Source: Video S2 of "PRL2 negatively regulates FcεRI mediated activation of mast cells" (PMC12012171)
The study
The authors compare wild-type mice with mice lacking PRL2 in myeloid cells, and mast cells grown from their bone marrow (BMMCs), to test whether PRL2 plays a part in mast cell responses triggered through the IgE receptor FcεRI.

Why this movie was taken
It is the single-cell calcium recording that goes with Fig. 3C. Mouse BMMCs, wild type (WT, left panel) and PRL2-deficient (KO, right panel), were sensitised overnight with anti-DNP IgE, loaded with the calcium dye Fluo-8 AM (green, brighter when cytosolic calcium rises) and stimulated with the antigen DNP-BSA (50 ng/mL), which the figure legend says was added at 1 min. Time-lapse confocal microscopy in Tyrode buffer, 37 °C and 5% CO2; one representative cell per panel. The printed clock runs from 0.000 to 4.917 min; with about 60 distinct frames this is roughly 5 s per frame. No scale bar is visible.

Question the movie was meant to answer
Does cytosolic calcium change in each cell over the recording, when and by how much, and do the WT and KO cells behave alike or differently?

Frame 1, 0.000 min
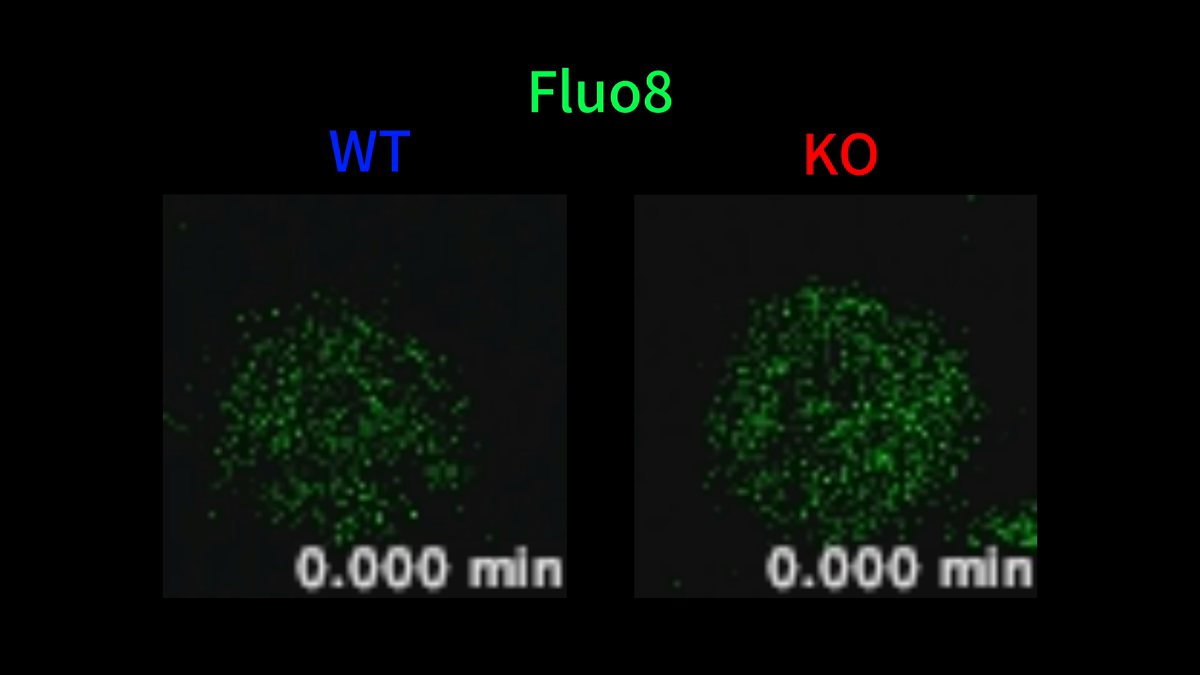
Both mast cells are at rest, armed but not yet triggered: anti-DNP IgE should already occupy their FcεRI receptors, and antigen is not due until 1 min. Fluo-8 gives only a sparse, dim, speckled signal through each rounded cell, as expected when pumps in the plasma membrane and ER hold cytosolic calcium near 100 nM. The speckle is mostly photon noise at low signal, so it should not be read as local calcium sparks.

In mast cells generally, multivalent DNP-BSA crosslinks the IgE-bound receptors. Lyn and Syk then phosphorylate the receptor and the adaptor LAT, and PLCγ makes IP3, which releases calcium from the ER. Store depletion is sensed by STIM1, which opens Orai1 channels, and the entry that follows is needed for granule exocytosis (PMC4133723). The experiment asks whether losing the phosphatase PRL2 changes the timing, size or duration of this calcium response.

The KO cell is about a third brighter than the WT cell, and its signal leans toward one side. That could mean higher resting calcium, but Fluo-8 is a single-wavelength dye, so unequal loading or focal plane could explain it equally well. Each cell's later change is therefore best judged against its own baseline.

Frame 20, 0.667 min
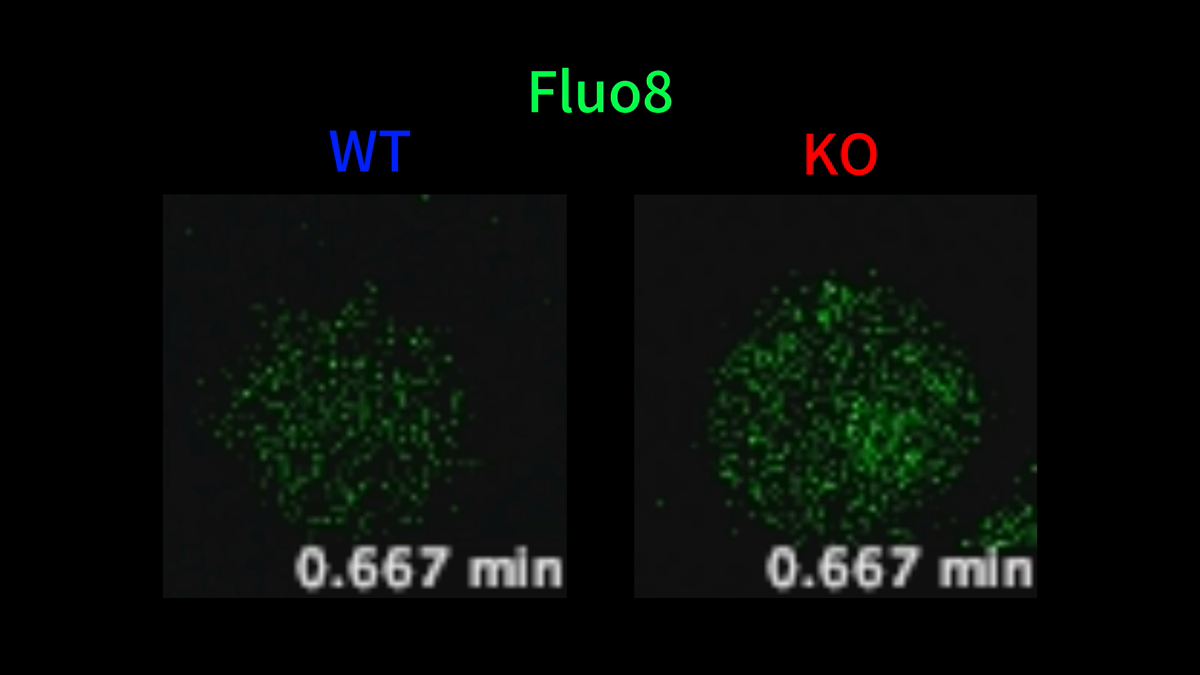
Both mast cells stay at rest, as expected with antigen not due until 1 min. Neither genotype shows a spontaneous calcium spike or oscillation: Fluo-8 stays low in the KO cell and low, perhaps fading slightly, in the WT cell. IgE occupancy alone is therefore not driving a visible calcium rise here, and pumping and leak appear balanced. Any slight WT fading is more likely bleaching or focus drift than a real fall in calcium.

The KO cell's signal keeps leaning to one side: a modestly brighter patch, off centre in the cell, recurs in about the same place throughout this interval, so it is probably structural rather than noise or a brief calcium release. Uneven dye, from the nucleus or from Fluo-8 trapped in organelles, could produce it, though a small standing calcium difference cannot be excluded. The KO cell remains the brighter of the two, so each has a usable but different pre-antigen baseline.

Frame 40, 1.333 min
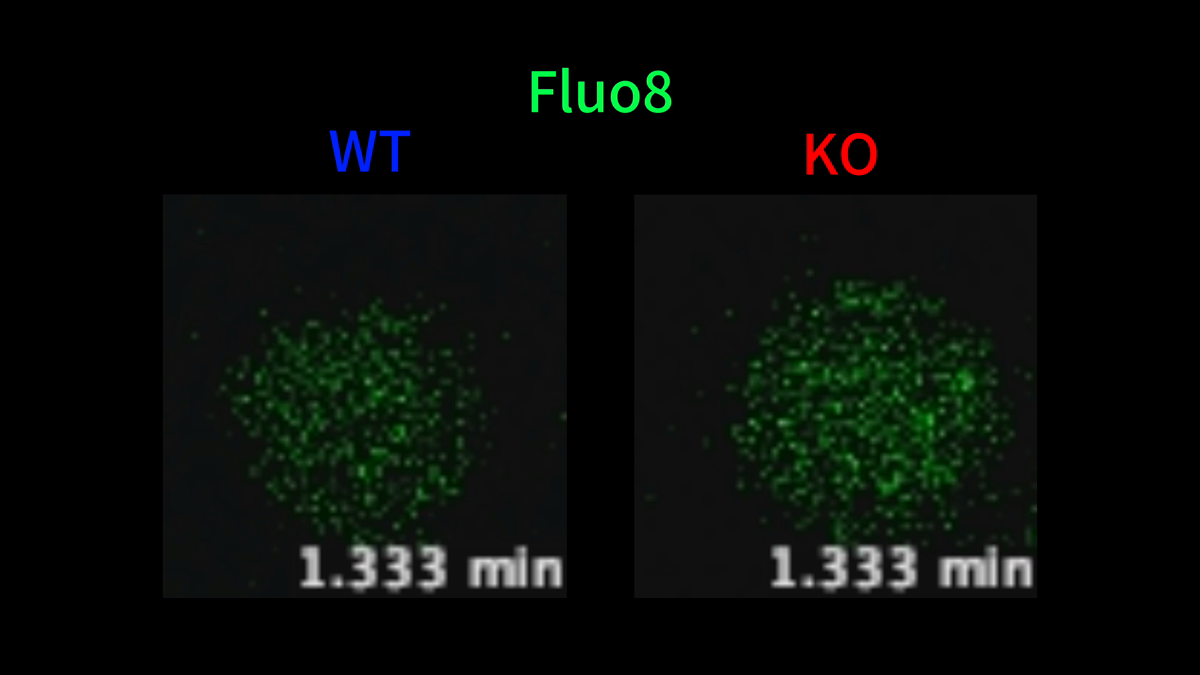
Neither mast cell has mounted a sustained calcium response about 20 s after antigen was due, but the WT cell gives a short, partial rise around the time of addition. Its whole-cell Fluo-8 climbs from 0.917 min to about one and a half times its resting level at 1.000 min, well beyond its frame-to-frame flicker, and is back near rest by 1.167 min. The WT cell shifts sideways slightly at the same time, so a jolt or refocus from adding antigen is as likely as a brief calcium release. The KO cell only creeps up by about 10 to 20%, with no wave or spike.

A lag before the full response is expected: in human gut mast cells, calcium peaked a median of 90 s after IgE receptor crosslinking (PMC5712982). DNP-BSA must mix in and crosslink enough receptors, and Syk, LAT and PLCγ must then build IP3 to the level that opens ER channels. These steps may already be under way, but Fluo-8 cannot report them, and the signal does not yet separate the genotypes.

The KO cell's brighter patch evens out and its centre brightens by 1.333 min, while the neighbouring cell at the edge of its field fades. A small change of focus or position after addition would explain all three, so the KO cell's slow creep need not be calcium. The WT fading I suggested has not continued, which argues against steady bleaching.

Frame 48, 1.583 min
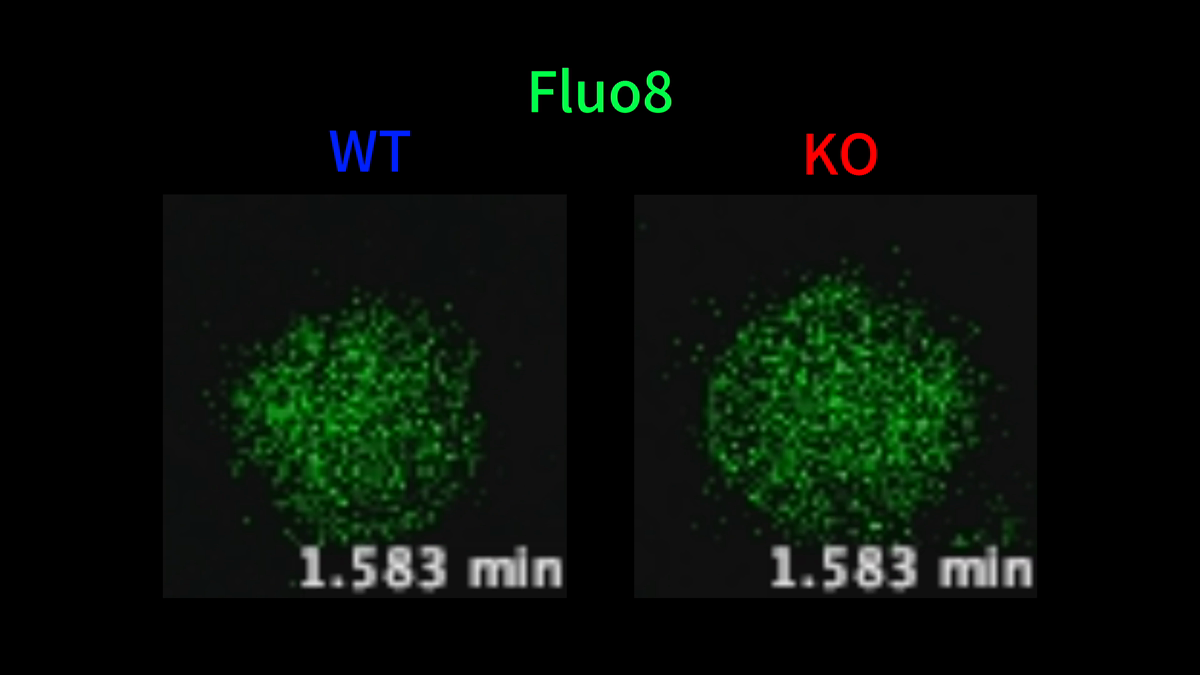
Both mast cells now begin their main antigen response: cytosolic calcium rises almost together, about 30 to 35 s after DNP-BSA was due. Fluo-8 remains low at 1.417 min, lifts only slightly in the WT cell at 1.500 min, then jumps through most of each cell by 1.583 min. Against its own resting level the WT cell has risen further, to about two and a half times, while the KO cell is at about 1.8 times. A lag followed by a steep rise fits IP3 reaching the level at which ER channels open and released calcium recruits more of them. Orai entry may already contribute, but Fluo-8 cannot separate the sources.

The WT cell brightens more on one flank and centrally, whereas the KO cell fills more evenly. The WT flank was already a little the brighter before the jump, so uneven dye or thickness is a better explanation than a release site there; calcium can also cross a cell within one 5 s frame interval.

Losing PRL2 has neither blocked nor clearly delayed onset in this cell. The two cells now look about equally bright only because the KO cell started brighter. The cells move independently of each other, so one focus change shared by both is unlikely to explain a jump this large.

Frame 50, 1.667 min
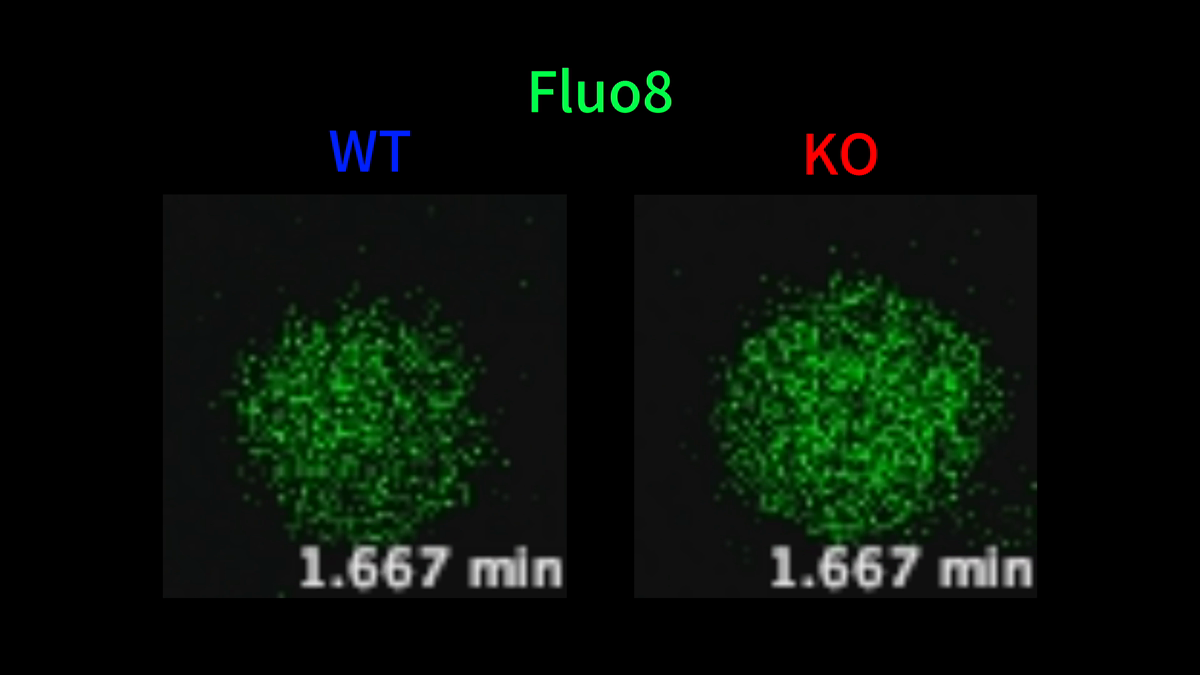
The two mast cells begin to follow different courses: cytosolic calcium keeps climbing in the KO cell, while the WT cell roughly holds the level it had just reached. Over this 5 s step, Fluo-8 brightens by about a quarter through most of the KO cell, including its centre and one flank, with no front crossing it. Release and any entry are therefore still outpacing the pumps there. In the WT cell they are closer to balance, though one frame cannot distinguish a plateau from a pause.

The KO cell is now the brighter by eye, but it is only catching up: each cell stands at about 2.3 to 2.4 times its own resting level. The visible difference therefore reflects the unequal starting points, and the movie does not yet show a stronger response without PRL2.

The WT cell stays brighter on the same flank as before the response, which supports uneven dye or thickness there. The raised signal persists in both cells, so a passing focus change is less likely.

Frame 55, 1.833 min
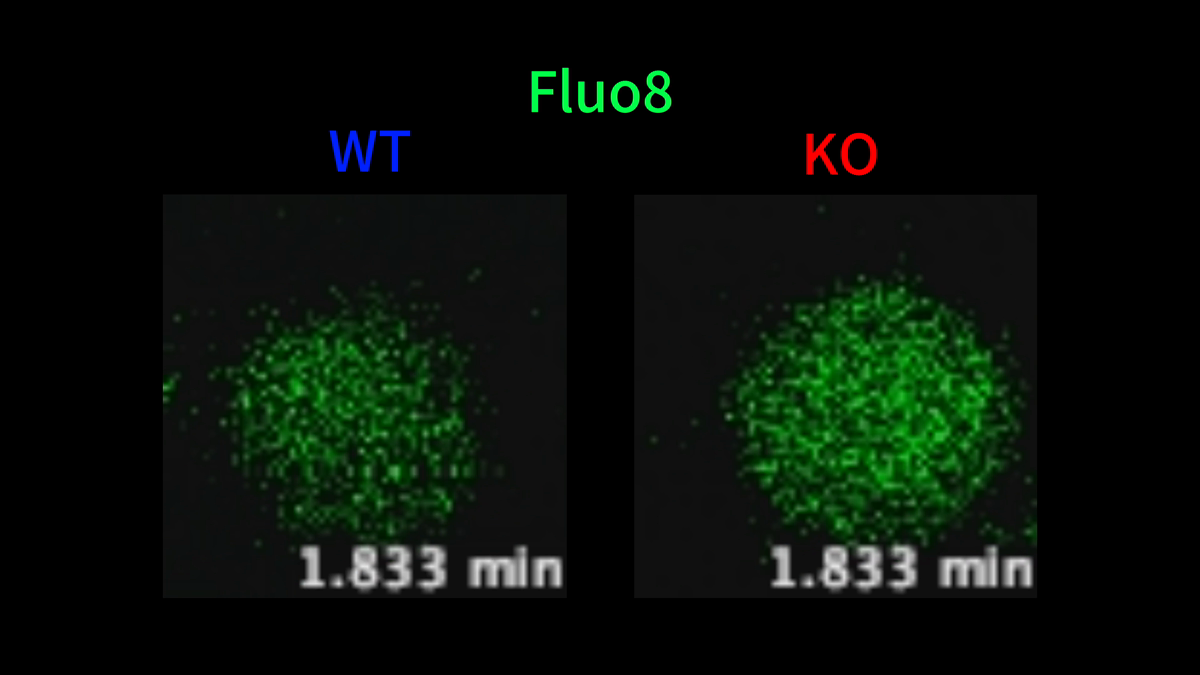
The WT mast cell's calcium has passed its first peak, while the KO cell keeps its calcium high. Over these 10 s, Fluo-8 thins by about 10% in the WT cell by 1.750 min and stays at that level at 1.833 min, so the hold at 1.667 min was the top of a brief peak at about two and a half times rest. The WT pumps are probably removing calcium slightly faster than ER release and Orai entry supply it; the cell is still at more than twice its resting level. A small focus change could contribute to the drop.

The KO cell's steep climb has slowed to a high plateau at about 2.4 times rest, much the same relative height as the WT peak. Maintaining that level against the pumps requires continued supply, perhaps from more lasting IP3 production or from store-operated entry, which Fluo-8 cannot tell apart. Its brightest region is central to one side, possibly over the nucleus or where the cell is thickest, so it need not mark a release site. The genotypes now seem to differ in how well the rise is sustained rather than in when it starts or how high it goes.

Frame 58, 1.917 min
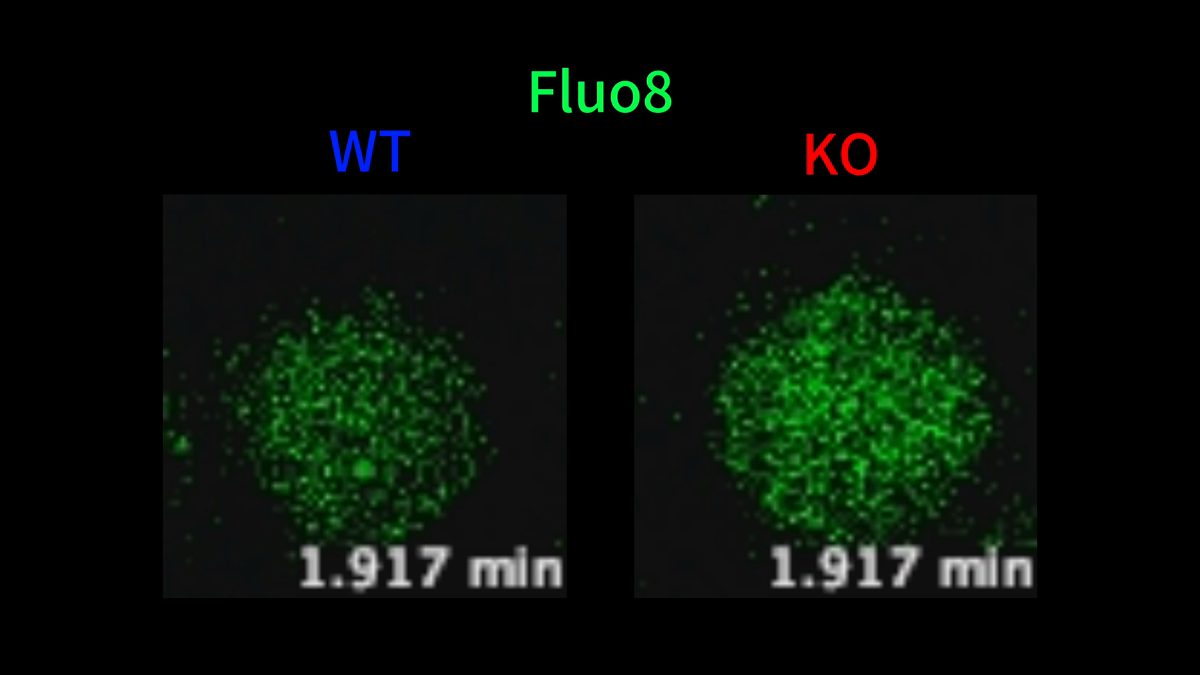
The KO mast cell holds most of its calcium while the WT cell continues a slow decline, so the difference in course persists for another 5 s. Fluo-8 remains high across the KO cell, slipping by only about 5%, within reach of its flicker, so supply and pumping there are near balance. The WT signal falls by nearly a tenth, to about twice its resting level. The WT response was therefore a large rise that is being cleared early, and its calcium is still well above rest.

The KO cell's brightest areas now spread through its centre and toward the opposite flank, which weakens my suggestion that they marked the nucleus or thickest region. The cell has shifted a little but keeps its rounded shape, so there is no sign of actin remodelling. A compact Fluo-8 spot in the WT cell is no brighter than the patches noise produces in neighbouring frames and says little about local calcium.

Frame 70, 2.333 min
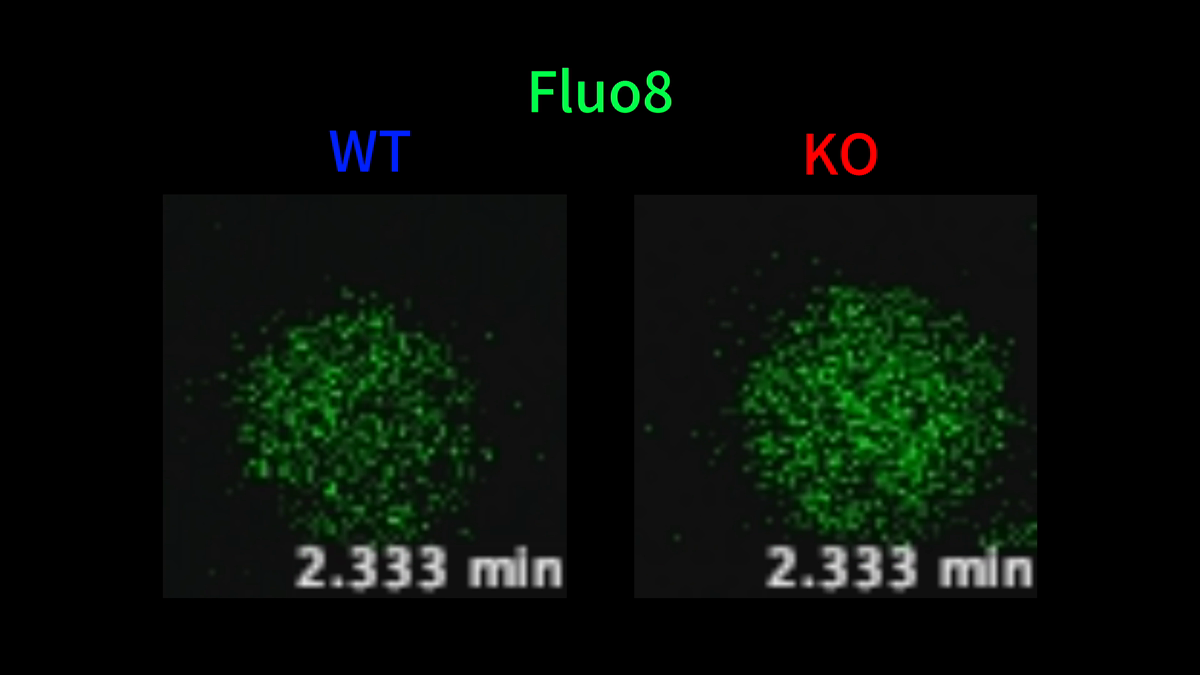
The KO mast cell's calcium steps down from its plateau, while the WT cell's slow decline flattens. KO Fluo-8 stays high through 2.083 min, drops by about 11% within one 5 s step to 2.167 min and eases a little further, ending at about 1.9 times its own resting level at 2.333 min. Pumping therefore briefly exceeds supply, as would happen if ER stores were emptying or IP3 production easing. The incomplete fall would fit continuing Orai entry, but Fluo-8 does not show the source. The KO cell shifts back and forth without a steady drift, and the drop remains when the cell is followed, though a focus change could still account for part of it.

The WT cell eases from about twice to about 1.9 times its resting level, with no second spike. Relative to its own start each cell is therefore about equally raised for the moment. The KO cell has held its high level longer, but the apparent gap in brightness is mostly the gap they began with.

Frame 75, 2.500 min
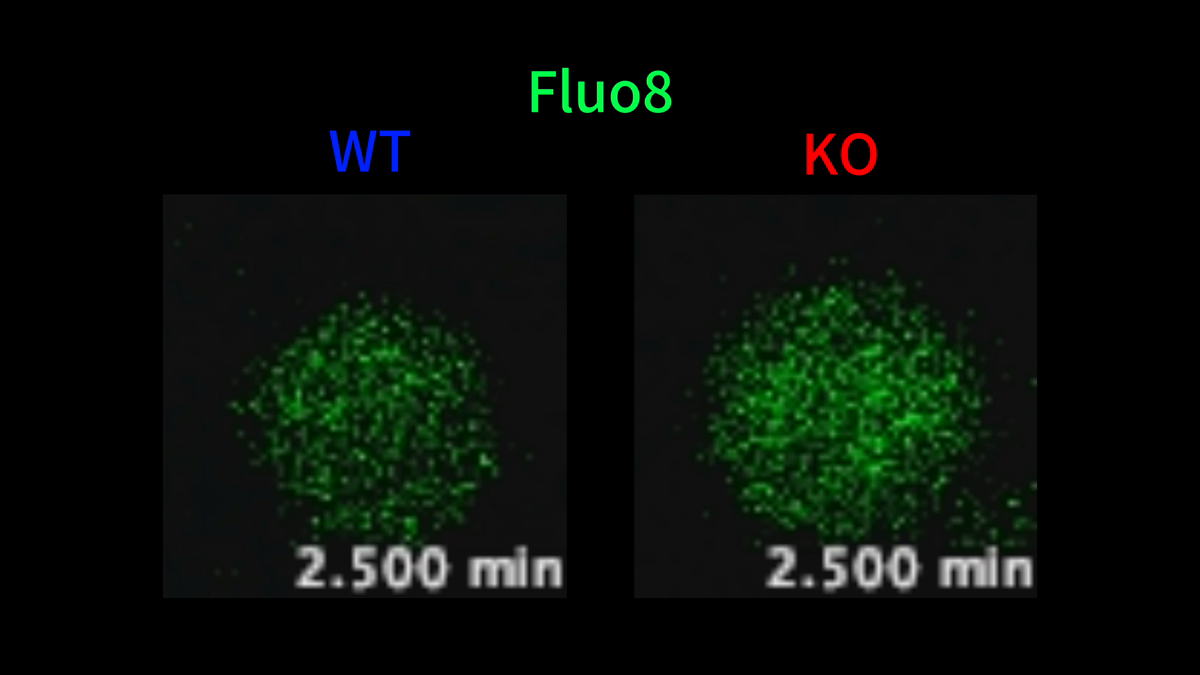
The KO mast cell's calcium stops falling and holds at about 1.9 times its resting level, while the WT cell holds at about 1.8 times its own. KO Fluo-8 is flat through 2.417 and 2.500 min. The sag I described therefore looks more like a step down to a lower plateau, or partly a focus change, than the start of a return to rest. About 90 s after antigen was due, holding calcium up against the pumps probably requires Orai entry as well as any remaining ER release in both cells, because stores alone usually run down.

The WT cell shows no second rise, but neither has it returned to rest, so at this point both genotypes are sustaining calcium to a similar relative extent.

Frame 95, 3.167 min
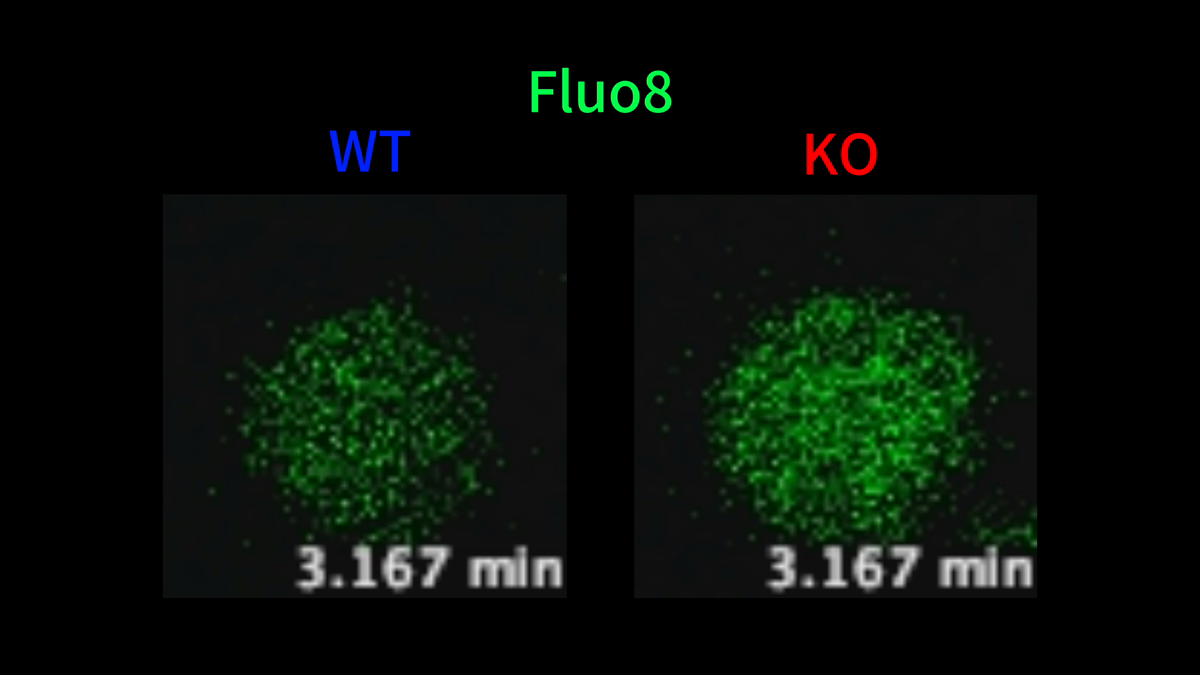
The KO mast cell's calcium climbs again, so the lower plateau I described was a dip between two rises rather than a settled level. KO Fluo-8 is flat to about 2.583 min, then fills in gradually across most of the cell and is nearly 20% brighter by 3.167 min, at about 2.2 times its resting level. This gain takes more than half a minute, unlike the abrupt first jump, and no wave crosses the cell. Slow, cell-wide growth would fit Orai entry building up after store depletion, probably with IP3 still being made, although repeated ER release could look similar at this sampling. Refocusing could add to it, but the cell's outline changes little as it brightens.

The WT cell goes the other way first: its Fluo-8 sinks to about 1.5 times rest by 2.917 to 3.000 min. It then regains about 15% by 3.083 to 3.167 min, more than its usual flicker, so a weak, later second rise may be starting there too. The genotypes separate in this interval mainly because the WT cell clears its calcium while the KO cell is already building it up again.

